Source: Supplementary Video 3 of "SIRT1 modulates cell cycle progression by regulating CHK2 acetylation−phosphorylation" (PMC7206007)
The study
The authors lower, remove or inhibit the deacetylase SIRT1 in cultured human cells and mouse cells, and test what this does to the checkpoint kinase CHK2, to cell division and to cell survival.

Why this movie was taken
It appears to belong to the live imaging of mitosis in control and SIRT1-knockdown cells. The caption gives only the video number, so it is unsure which condition this is and whether any drug was added. According to the methods, the cells are a HEK293 line stably expressing histone H2B fused to GFP (green), which marks chromatin. Single panel, widefield fluorescence, 20x objective, Nikon Biostation, 37 °C, one image every 15 min for 48 h. The printed counter runs from round 75 to 125 of 193, and the clock from 11:20 to 23:50 on the same day, so the clip covers about 12.5 h. Many file frames are repeats. The scale label is cut off at the edge and should not be used.

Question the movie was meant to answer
How does the chromatin of these cells change over time, do cells enter and complete mitosis, how long does it take, and how are the chromosomes distributed?

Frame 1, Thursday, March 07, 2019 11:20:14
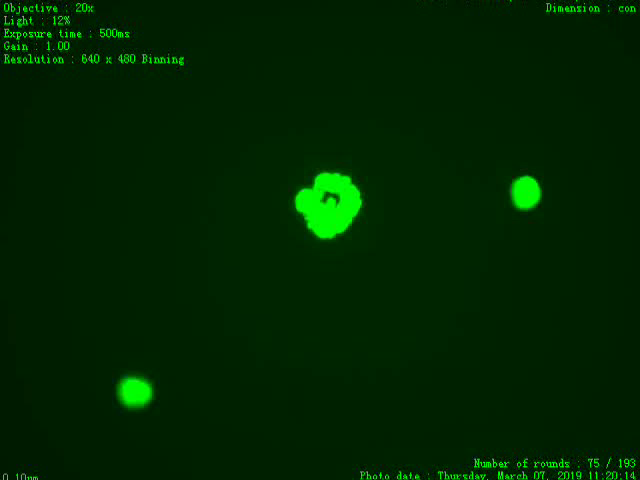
H2B-GFP is built into nucleosomes, so it follows the DNA of these HEK293 cells through the cycle; cytoplasm, spindle and membranes go unseen. In a normal division, chromosomes condense, gather on a metaphase plate and separate into two equal sets that decondense into daughter nuclei, usually within an hour or so of nuclear envelope breakdown in cultured human cells. The spindle checkpoint delays anaphase until kinetochores are attached. CHK2, best known from DNA damage signalling, has also been linked to mitotic fidelity, and the study asks whether losing SIRT1 disturbs it; this clip's condition is unknown.

Now one cell carries a very large, lobed chromatin mass around a dark central gap, about twice as wide as the two compact, smooth bodies elsewhere. Its projected area suggests extra DNA, probably polyploidy from an earlier failed division, although spreading could also enlarge it. The knobbly edge and gap fit either condensed chromosomes in a prometaphase-like ring or a multilobed, doughnut-shaped interphase nucleus. The signal is saturated, so neither DNA content nor condensation can be read from brightness. The two small bodies could be interphase nuclei or condensed chromatin of rounded or dying cells. A plate, separation or persistence over the next frames should distinguish these states.

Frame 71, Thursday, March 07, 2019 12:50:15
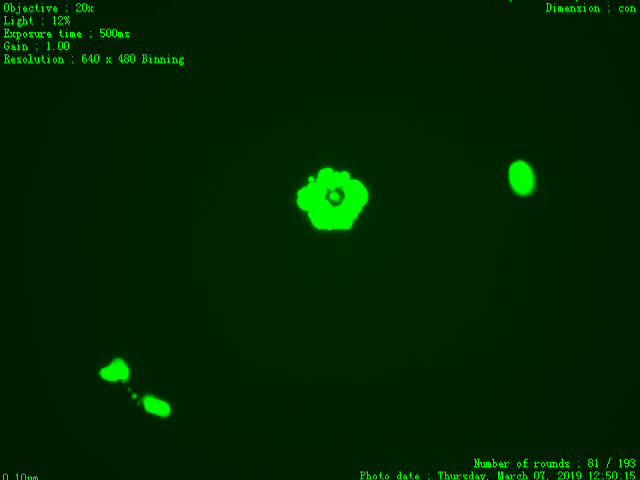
The cell nearest the lower edge divides its chromatin. Its single H2B-GFP body was oval at 11:50, had become two similar-sized masses by 12:20, and these were farther apart by 12:50. Two comparable sets moving apart fit anaphase followed by mitotic exit better than apoptotic fragmentation, so that body was probably mitotic chromatin seen blurred in a rounded cell. Mitotic entry was not captured, so its length is unknown.

Segregation may be imperfect: by 12:50 small H2B-positive specks lie in a line between the daughters, one of which is irregular. They could be lagging fragments or remnants of a stretched chromatin bridge, and might form micronuclei; blur could have hidden them earlier.

The giant chromatin keeps its lobed ring around a central spot for 90 minutes, shifting its lobes without forming a plate or separating. This favours a multilobed interphase nucleus, though prolonged prometaphase arrest remains possible. The third cell's chromatin stays single and smooth, consistent with interphase.

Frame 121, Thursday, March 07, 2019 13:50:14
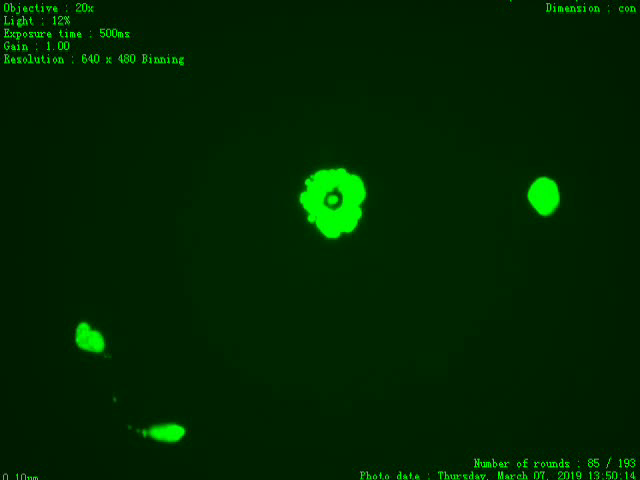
The two daughters are leaving mitosis and moving apart as separate nuclei. The distance between them has more than doubled in an hour, farther and later than anaphase spindle elongation usually carries chromosomes, so the cells are probably respreading and crawling. One nucleus became deeply cleft by 13:20 and now has closely apposed lobes with uneven H2B-GFP texture, consistent with decondensation. Its lobing probably reflects uneven chromosome grouping as the envelope re-formed, or tension from trapped chromatin.

The imperfect segregation now looks more convincing: H2B-positive specks remain strung out between the daughters, and the other nucleus has elongated with beads trailing from the end facing its sister. This favours remnants of a stretched chromatin bridge, although lagging fragments are still possible. No continuous strand is visible, but a thin one could be below detection, so severing is unproven.

The giant chromatin again keeps its ring without a plate or separation, further supporting an interphase state. The third nucleus shifts and broadens, perhaps by flattening or turning, with no sign of division.

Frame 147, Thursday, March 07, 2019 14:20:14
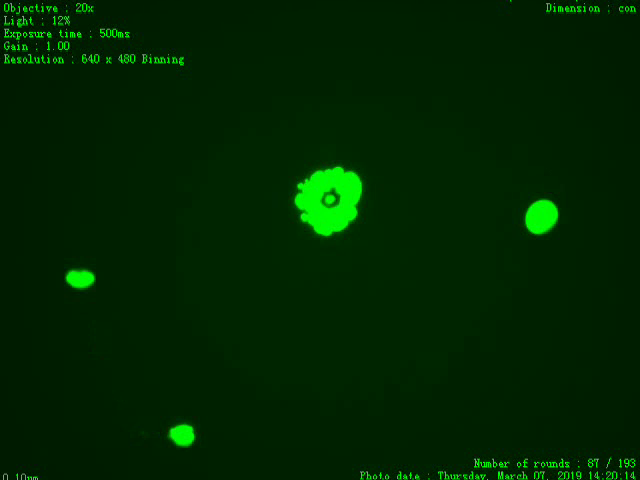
The daughters keep migrating apart, and the chromatin link between them has probably given way. Their separation grows by about half in 30 minutes, mostly because the cleft nucleus moves away, while its sister loses its beaded tail and changes from a stretched spindle shape to a compact, rounded one. That recoil fits release of tension after a thin bridge broke or pulled free, although turning of the nucleus could contribute. The H2B-positive specks have almost vanished, leaving only a faint trace near the rounded nucleus; they may have been drawn in, dispersed or moved out of focus, so clean resolution is not shown.

The cleft nucleus is now a smaller, brighter bean with a shallow notch and no visible texture. This weakens the earlier suggestion of steady decondensation: it may be rounding or tilting as the cell crawls, or compacting.

The giant chromatin keeps its ring, with small knobs more distinct along one edge and no segregation. The third nucleus moves and becomes a smooth oval, consistent with a motile interphase cell.

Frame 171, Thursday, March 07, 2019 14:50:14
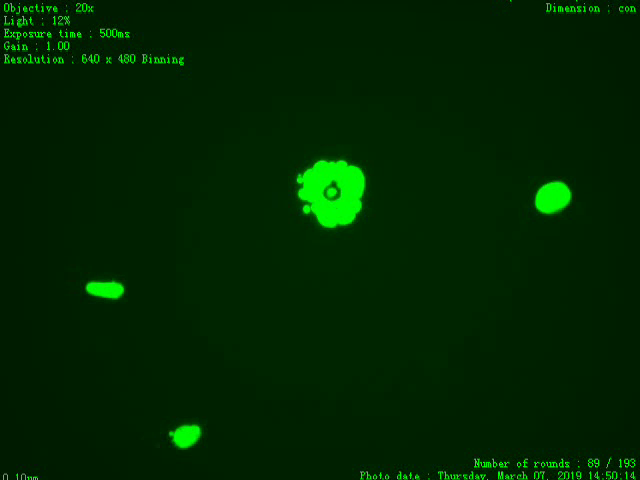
The daughter cells have stopped separating, which fits independent crawling rather than any remaining push or pull from division. The formerly cleft nucleus reverses course, closing the gap to its sister by about a tenth, and stretches into a smooth rod. Its long axis lies closer to its direction of travel than to the line toward its sister, so the crawling cell probably squeezes it, or it has turned edge-on; a taut chromatin bridge is less likely.

The sister nucleus now has a distinct H2B-positive bead at its margin, on the side where the faint trace lay. The earlier impression that the specks had nearly vanished therefore needs correcting: some chromatin persists, probably as a micronucleus or nuclear bud left by the imperfect segregation.

The giant nucleus still holds its ring after 3.5 hours. Two small bodies on one edge now look rounder and more separate, resembling buds or micronuclei, though thin connections may be unresolved. The third nucleus moves and turns without dividing.

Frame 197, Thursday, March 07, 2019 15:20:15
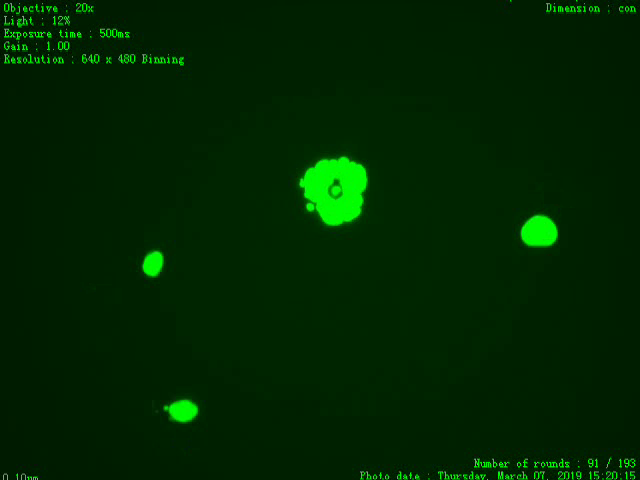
The daughter cells remain motile about three hours after separating, and the formerly cleft nucleus has sprung back from a rod to a short oval while travelling farther than in-place turning could explain. This reversible change supports the idea that crawling forces squeezed or tilted the nucleus. Its small size could raise the question of pyknosis, but continued directed movement without fragmentation favours a living G1 cell. Both daughters still project far less area than the third nucleus, so little post-mitotic nuclear expansion is evident.

The sister nucleus moves the same way as its H2B-positive bead, which stays at its margin with fainter specks beyond. This shared movement suggests that chromatin left by imperfect segregation lies in the same cell, as a micronucleus or attached bud.

The giant nucleus keeps its ring at four hours. One marginal body now sits closer against it while another stays distinct, so their separateness is still unclear. The third nucleus migrates and flattens along its leading side, probably pressed by cell structures ahead of it; it does not divide.

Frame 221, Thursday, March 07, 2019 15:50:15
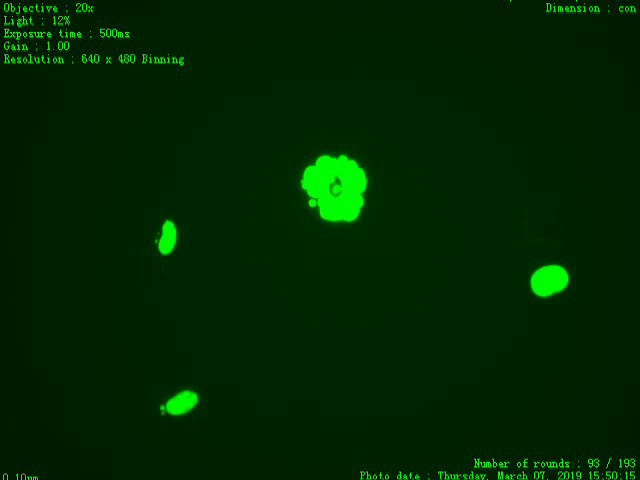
Both daughters now appear to carry leftover chromatin from the imperfect division. The formerly cleft nucleus shows one or two faint H2B-positive specks beside its concave flank, while its sister's marginal bead is now two small bodies. Fragments in both cells would fit a bridge that broke with pieces going each way, or several lagging fragments. The new specks could also be fresh nuclear buds or have come into focus, so their origin is a guess. The earlier focus on the sister alone was probably too narrow.

The formerly cleft nucleus stretches into a notched rod again as its cell crawls on, and the gap between daughters widens by about a tenth. The sister elongates and shows mottled H2B-GFP texture. It now projects about a third more area than at 14:20, consistent with decondensing chromatin and early nuclear growth, although flattening would also enlarge it.

The third cell's nucleus travels more than its own length and loses its flat edge, showing that the flattening was reversible. The giant nucleus keeps its ring, one marginal body still distinct and the other nearly merged with its outline.

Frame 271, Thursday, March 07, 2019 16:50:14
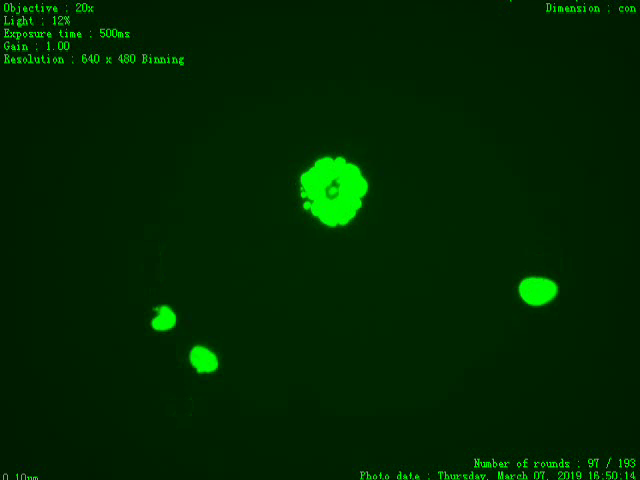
The two daughter cells abruptly reverse and converge, which reopens the possibility that they are still joined. Their nuclear spacing shrinks by about a sixth by 16:20, then collapses to about a third of its 15:50 value by 16:50, with both nuclei moving inward. Crawling cells may simply have met, but fast mutual approach would also fit recoil of a cytoplasmic bridge. In other mammalian cells, trapped chromatin can delay abscission for several hours [PMC8699595]; H2B-GFP cannot show such a tether. My 14:50 preference for independent crawling is therefore less secure.

The formerly cleft nucleus shortens from a pinched pear to a C, its H2B-positive specks lying at the notch. The sister rounds up, losing its mottling, and its bead is now at most a small marginal bump: rotated, overlapped or rejoined, not necessarily resolved.

The giant nucleus becomes rounder but keeps its ring after 5.5 hours; several bodies now stand out along one edge, strengthening the case for buds or micronuclei. The third nucleus shifts and reshapes without dividing.

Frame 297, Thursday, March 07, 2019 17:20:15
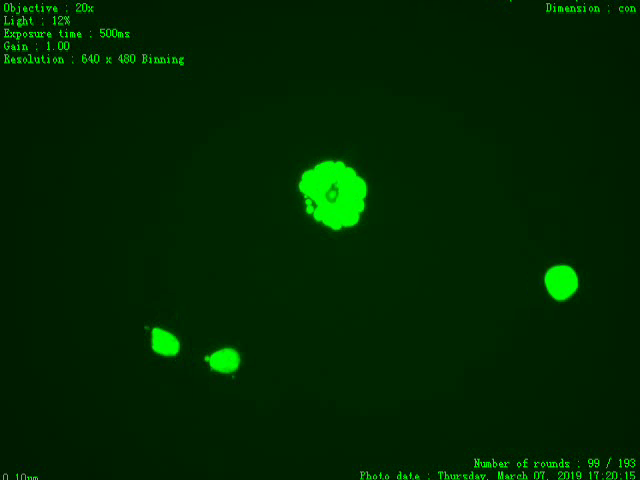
The daughters stop converging and stay near neighbours as separate nuclei, with no sign of fusing back into one binucleate cell. Their spacing is almost unchanged, because the sister moves away while the formerly cleft nucleus shifts nearly as far and swings around it. Inward recoil was therefore brief, if it happened at all. Cells crawling in contact would explain this, and an unseen cytoplasmic link remains possible.

The sister's H2B-positive bead is distinct again, facing its sibling, with another faint speck at its margin, so its near disappearance at 16:50 was probably overlap or rotation. The formerly cleft nucleus fills its notch and becomes a teardrop, with faint specks beyond its tip. Leftover chromatin thus persists beside both daughters about five hours after separation, most simply as micronuclei or buds.

The giant nucleus keeps its ring at six hours, its marginal bodies now lying in a shallow bay, with no segregation. The third nucleus migrates and rounds without clear condensation, so its shape alone does not indicate mitotic entry.

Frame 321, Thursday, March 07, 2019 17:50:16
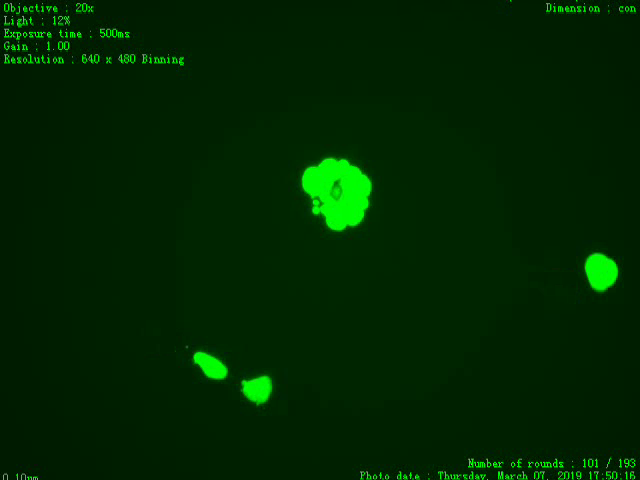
The daughter cells now travel together, both nuclei moving more than their own length in nearly the same direction while their spacing shrinks by about a sixth. The giant nucleus barely moves and the third goes another way, so this is cell migration, not drift. Contact between crawling siblings would explain it, as would an unseen cytoplasmic link; neither is proven.

The formerly cleft nucleus stretches roughly along its path, its narrow end and a faint H2B-positive speck trailing, probably as the crawling cell deforms it. Its sister turns angular, with its bead now close against the corner facing its sibling, so leftover chromatin still accompanies both.

The giant nucleus keeps its central gap after 6.5 hours, but its lobes bulge more and the bay holding its small marginal bodies deepens. That fits a remodelling, multilobed envelope, with no plate or segregation. The third nucleus also travels about its own length and gains a shallow dent, without dividing.

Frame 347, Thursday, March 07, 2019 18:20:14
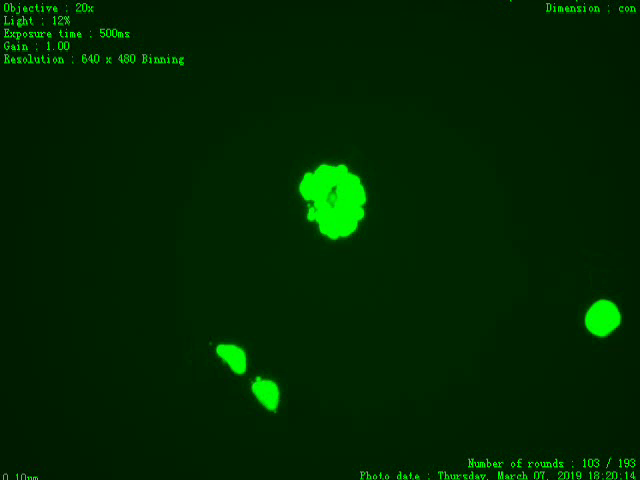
The daughter cells remain close but no longer move in step. The formerly cleft nucleus travels more than twice as far as its sister and swings around it, leaving their spacing only slightly smaller. Separate crawling within a contacting pair would explain this, and an unseen cytoplasmic tether would still allow it.

The faint H2B-positive speck behind the formerly cleft nucleus moves almost exactly as far and in the same direction, strengthening the case that this leftover chromatin lies inside that cell, probably as a micronucleus. The nucleus itself bends and shortens. Its sister tapers away from its sibling, and its marginal bead stands out again on the facing side, so neither remnant has resolved six hours after separation.

The giant nucleus keeps its gap at seven hours, but its lobes look smaller and more numerous and its bay has partly filled, with one marginal body still distinct. Its envelope probably keeps remodelling. The third nucleus travels more than its own length and becomes nearly circular; rounding alone does not establish mitotic entry, and no plate is visible.

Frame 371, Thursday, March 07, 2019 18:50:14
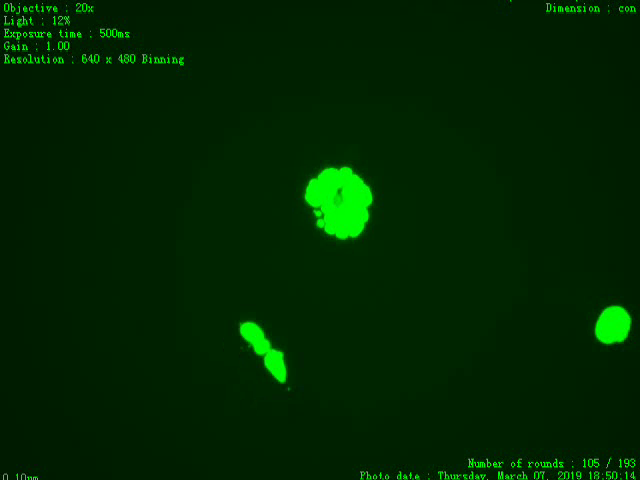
The daughter cells converge again, bringing their nuclei almost end to end about 6.5 hours after separation. Both travel roughly their own length toward the giant cell, and their spacing falls by nearly a third. My 17:20 view that convergence was brief now looks too narrow. Siblings crawling in contact, an unresolved cytoplasmic link or a return to one shared cytoplasm after failed abscission could each explain it; H2B-GFP shows no cell membranes, and nuclear contact is not nuclear fusion.

The formerly cleft nucleus is pinched into a large and a small lobe, probably by crowding or an old envelope weak point. The sister narrows, and its facing bead is no longer distinct, perhaps hidden at the contact. A new speck lies beyond its far tip, while others lie beside its sibling's waist, so leftover chromatin persists.

The giant nucleus keeps its ring at 7.5 hours, with two marginal bodies now clearly distinct, favouring micronuclei or narrow-necked buds. The third nucleus loses its circular outline and gains a shallow notch without a plate, making its rounding unlikely to have been mitotic entry.

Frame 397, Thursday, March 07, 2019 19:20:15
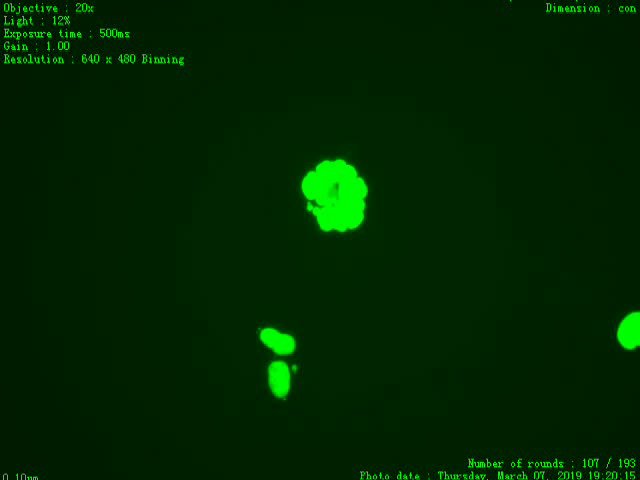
The daughter nuclei come apart again after their end-to-end contact, so they did not fuse about seven hours after separation. Only a narrow gap opens between them, with their centres about a tenth farther apart, because the sister edges away while the formerly cleft nucleus swings round it. Independent crawling fits, but a cytoplasmic tether or shared cytoplasm remains possible.

The sister broadens from a taper into an oval with mottled H2B-GFP texture, probably as it flattens and squeezing eases. Its bead reappears beside the end facing its sibling, supporting the idea that contact hid it. The formerly cleft nucleus keeps its waist, but the lobe nearer its sister is now the larger one; chromatin may have shifted through the waist, or the nucleus turned. Faint specks persist near both nuclei.

The giant nucleus keeps its gap after eight hours, while a narrow fissure extends inward beside its marginal bodies, probably by lobe remodelling, without segregation. The third cell migrates partly out of view, limiting further assessment of its division.

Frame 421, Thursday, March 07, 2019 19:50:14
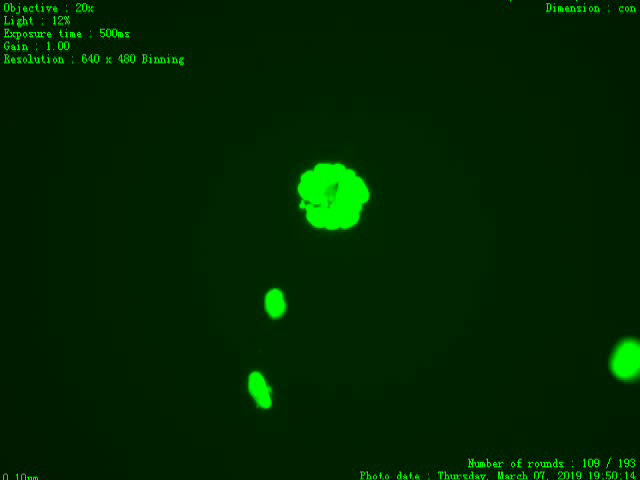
The daughter cells part rapidly, making a shared cytoplasm less likely about seven and a half hours after their chromatin separated. Their spacing more than doubles: the formerly cleft nucleus travels more than its own length toward the giant cell, while its sister retreats the other way. Two crawling cells explain this best, though a thin, stretchable cytoplasmic link remains possible. A barely detectable H2B-positive speck lies between them, perhaps residual chromatin, but no continuous strand is visible.

The formerly cleft nucleus loses its waist and becomes a compact oval with softer edges, probably as its cell rounds or lifts slightly out of focus. The sister narrows and keeps a bead against its flank, so its leftover chromatin persists.

In the giant nucleus, the fissure now nearly joins the central gap, with small bodies and possible thin connections along it. The far side remains continuous, fitting envelope remodelling rather than chromosome segregation. The third cell may be entering mitosis: its sharply outlined nucleus of 19:20 has become a blurred, rounded body, lifted out of focus much as the first cell's chromatin was before it divided. The same nucleus was also blurred at 11:20 without dividing, so this is only suggestive.

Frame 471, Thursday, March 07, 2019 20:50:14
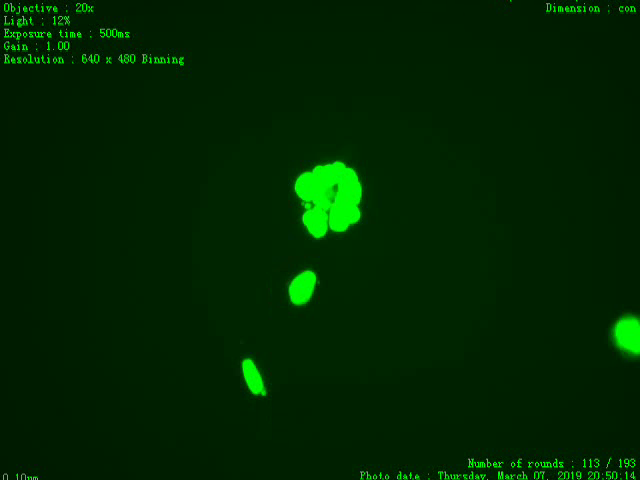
The giant nucleus is resolving into more separate lobes after nine and a half hours. By 20:20 one shoulder bulges and the outline narrows. By 20:50 a second cleft cuts in from the side facing the daughter cells, and with the widened first fissure it almost isolates one lobe, leaving small H2B-positive bodies in the gap. Envelope constriction, or nuclei loosening from a packed cluster, would explain this. Early apoptotic fragmentation is possible, but there is no plate or two-way segregation.

The daughter cells keep crawling separately: their spacing widens by about a third by 20:20, then partly closes as the sister turns back. The sister's bead stood clear of its nucleus at 20:20 and sits at its tip by 20:50, which favours a micronucleus over an attached bud, though a fine thread could be missed. The formerly cleft nucleus projects more area with sharper edges, probably from cell flattening or some G1 expansion, with a faint speck at its flank.

The third cell's chromatin, cut off at the field edge, stays one blurred, rounded body at 20:20 and 20:50. An hour of this fits sustained mitotic rounding better than a passing focus change, but no chromosomes or plate can be resolved.

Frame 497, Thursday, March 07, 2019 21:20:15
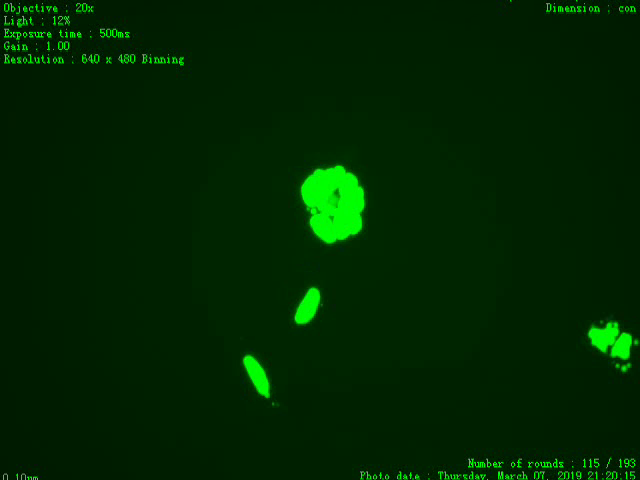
The third cell's chromatin has broken from one blurred, rounded body into two main angular masses with small H2B-positive pieces on opposite sides. A badly disordered mitotic exit probably explains this: the cell may have rounded up for mitosis around 19:50 to 20:50, then scattered its chromosomes and begun to flatten, bringing the pieces into focus. Apoptosis, including death during mitosis, could also fragment chromatin this fast, and no metaphase plate or anaphase was seen. Whether the pieces persist as nuclei and micronuclei or shrink into dense balls should help decide.

The giant nucleus closes much of its newer cleft and its nearly isolated lobe packs back against its neighbours, so my 20:50 impression of increasing separation was premature; reversible envelope remodelling or shifting of packed nuclei fits better. The formerly cleft daughter nucleus narrows again, so part of its larger outline at 20:50 was shape; it still projects about half again the area it had at 12:20, so some G1 expansion remains likely. It moves nearer its sister, and faint specks still accompany both daughters.

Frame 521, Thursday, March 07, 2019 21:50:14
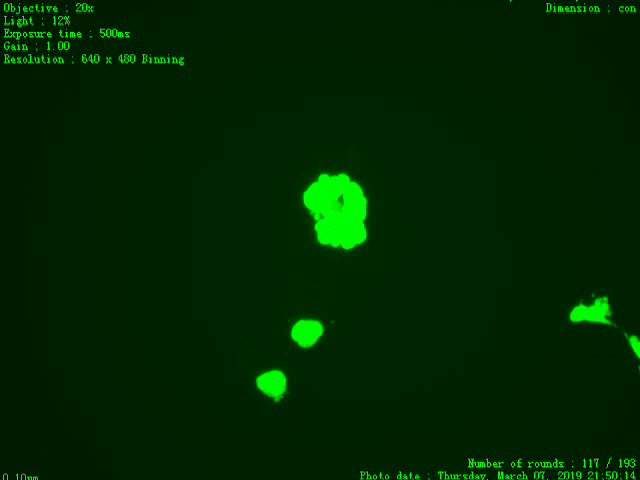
The third cell is pulling its chromatin into two masses still linked, or only just parted, by a chromatin bridge. By 21:50 their spacing has more than doubled, and each tapers toward the other into a thin H2B-GFP tail, with at most a faint gap between them. Stretched DNA between two separating sets supports an abnormal mitotic exit over apoptosis, and matches the bridge inferred earlier for the daughter pair. Its cause is unknown: dicentric chromosomes, incomplete replication or unresolved sister DNA are possible. Small knobs on one mass suggest misgrouped chromosomes. The other mass is partly out of view, so equality cannot be judged.

The daughter cells draw about a quarter closer while both nuclei change from rods to broader, compact shapes, probably as squeezing eases or they turn face-on. The sister keeps its marginal bead, and a speck lies farther from its sibling. The giant nucleus closes its second cleft almost completely but keeps its central gap and marginal bodies, again favouring reversible remodelling over fragmentation.

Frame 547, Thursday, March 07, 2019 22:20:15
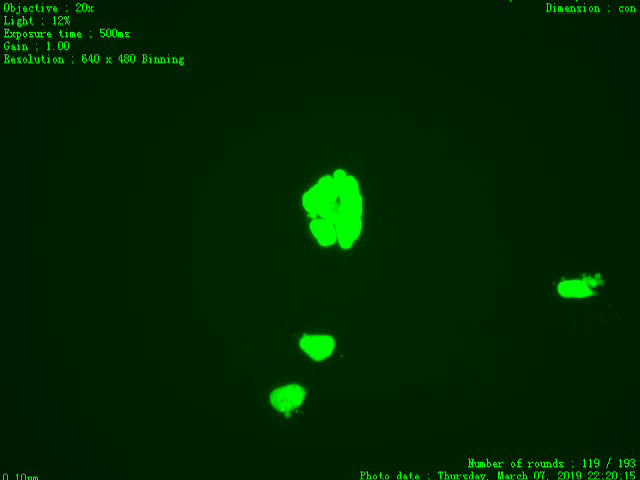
The third cell's two chromatin masses are pulling farther apart, and the bridge between them has either broken or thinned almost below detection. The mass still in view shifts most of its own length away from its partner, which has left the field. Its bright tail has shortened to a blunt point and the body is now a compact rod, but a very faint, interrupted H2B-positive trace continues from that point toward the partner's last position. This fits a stretched thread or the strand left by a recent break; the break itself and the partner's fate were not seen. A cluster of small H2B-positive bodies stays at one end, probably micronuclei or buds forming from misgrouped chromatin. One hour after scattering, the mass stays coherent, weakening the apoptosis reading.

In the giant nucleus, the cleft facing the daughters reopens where it lay at 20:50, again nearly isolating one lobe. Its apparent closure was therefore probably lobes pressing together over a lasting boundary, which fits closely packed nuclei or deep constrictions.

The daughters crawl together away from it at nearly constant spacing. The sister broadens and turns mottled, probably by flattening, and both keep marginal specks.

